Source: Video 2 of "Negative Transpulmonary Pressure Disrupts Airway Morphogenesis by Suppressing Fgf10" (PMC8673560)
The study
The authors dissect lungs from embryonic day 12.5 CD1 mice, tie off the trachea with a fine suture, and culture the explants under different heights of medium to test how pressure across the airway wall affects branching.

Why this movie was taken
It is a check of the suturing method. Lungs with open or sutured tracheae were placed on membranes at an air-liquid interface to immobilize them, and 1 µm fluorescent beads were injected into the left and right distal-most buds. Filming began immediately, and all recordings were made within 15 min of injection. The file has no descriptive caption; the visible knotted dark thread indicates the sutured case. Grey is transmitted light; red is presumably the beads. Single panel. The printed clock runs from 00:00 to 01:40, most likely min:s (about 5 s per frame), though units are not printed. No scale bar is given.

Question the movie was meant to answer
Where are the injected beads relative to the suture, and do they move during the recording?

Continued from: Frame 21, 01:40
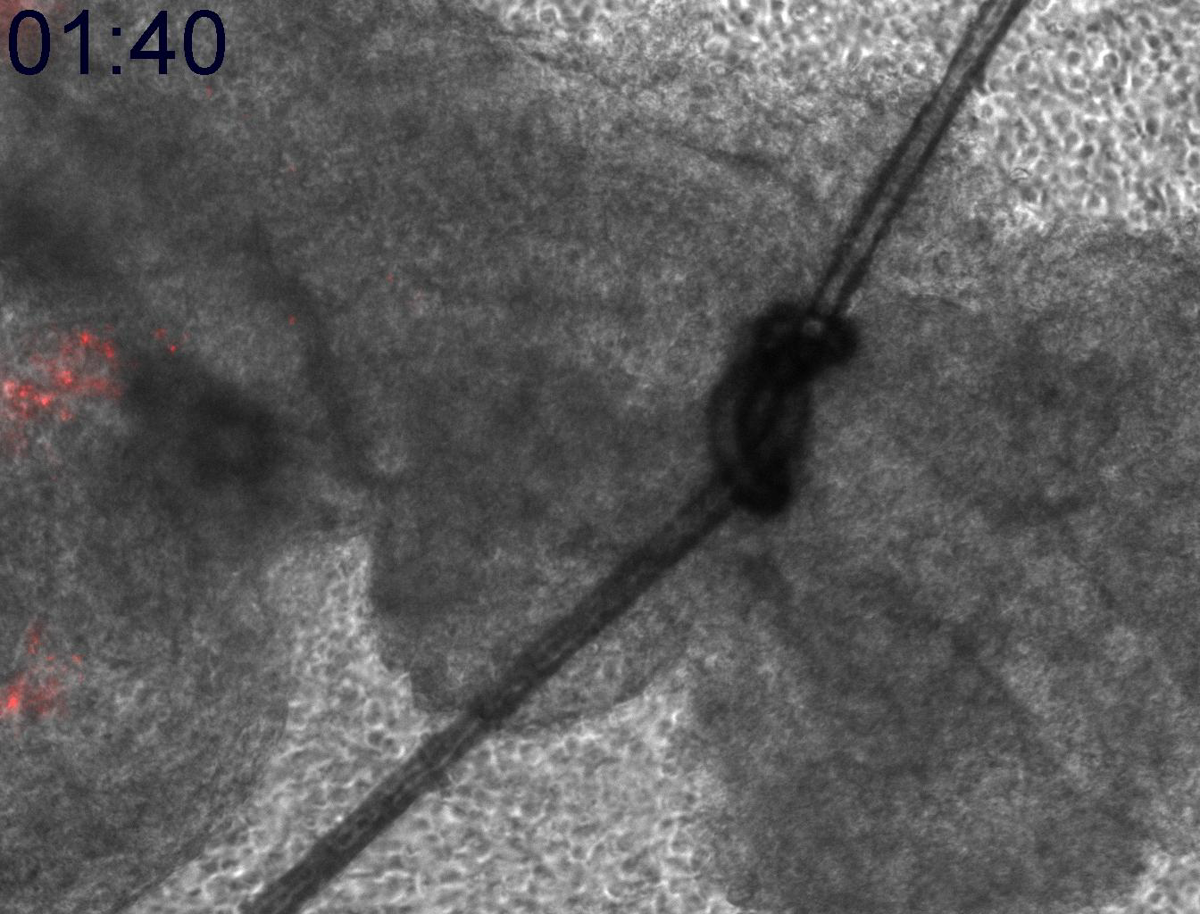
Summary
The embryonic day 12.5 mouse lung is a liquid-filled branching epithelial tube. From other work, its epithelium secretes liquid into the lumen (PMC9901166) and early airway smooth muscle pushes it to and fro (PMC4493131). Tying off the trachea should trap that liquid, so beads injected into the buds may move about but should not leave.

At 00:00 the beads lay in two main groups to one side of the knot, with a few faint outliers closer to it. From 00:00 to about 00:50 a loose group of beads apparently travelled from just below the larger group to the smaller one. It dimmed on the way at 00:10 to 00:15, brightened again on arrival at 00:20, then slowed and merged with the smaller group by about 01:00. From 01:15 an isolated bead near the larger group stepped toward the suture, against the drift, with its neighbours following weakly. By 01:40 it had gone, and a dimmer bead lay nearer the knot, perhaps the same one. The explant drifted as a unit throughout, and its tissue showed no visible contraction. At least some beads were therefore probably free in liquid, which moved between branches, but the driving force was unseen.

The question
The movie shows bead position clearly: all visible beads stay on one side of the knot, presumably the lung side, and none appears at or beyond it in any frame from 00:00 to 01:40. Do they move? Most follow the explant's drift. The group that passed to the smaller cluster (00:00, 00:15, 00:20, 00:45) very probably moved, and the isolated bead moved a little (01:10 against 01:30), perhaps more by 01:40. I saw no sustained stream toward the trachea.

The companion movie, with no thread in view, helps. There beads line the branch point and the tracheal lumen, form a bright heap at its mouth and lie outside the tissue, yet those inside also stay almost still. The absence of a stream is thus weak evidence, while the absence of beads along the trachea and past the knot is stronger. It is consistent with a sealed airway but does not prove one: the lumen is hidden, deep or dim beads could be missed, 100 s is short, and each condition is seen in one lung.

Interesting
First, the bead group's passage was fast at first and slowed as it reached the smaller group. Perhaps pressure left by the injection relaxed into a blind-ended branch, or a contraction out of view pushed the liquid. Confidence is moderate that beads travelled, because the group dimmed midway, and low for the cause. Fast volume imaging, with and without nifedipine to block contraction, would test it.

Second, the isolated bead moved toward the suture while the brightest spot of the smaller group moved slightly away, so branches may carry liquid in different directions. From other work, a model of airway peristalsis predicts little fluid transport when the airway is closed (PMC4493131), so small opposing shifts would fit. Confidence is low, especially for the jump at 01:40. Imaging several frames per second with a labelled epithelium would show whether it is one bead travelling along an airway.

Third, the faint beads nearest the knot only drifted with the tissue. They may be stuck to epithelium, lodged in mesenchyme, or held in a stagnant dead end behind the knot. Beads inside the trachea of the companion lung are nearly as still, so stillness alone does not show a block. Confocal sections with E-cadherin staining would locate them, and cutting the suture would test whether liquid can carry them.

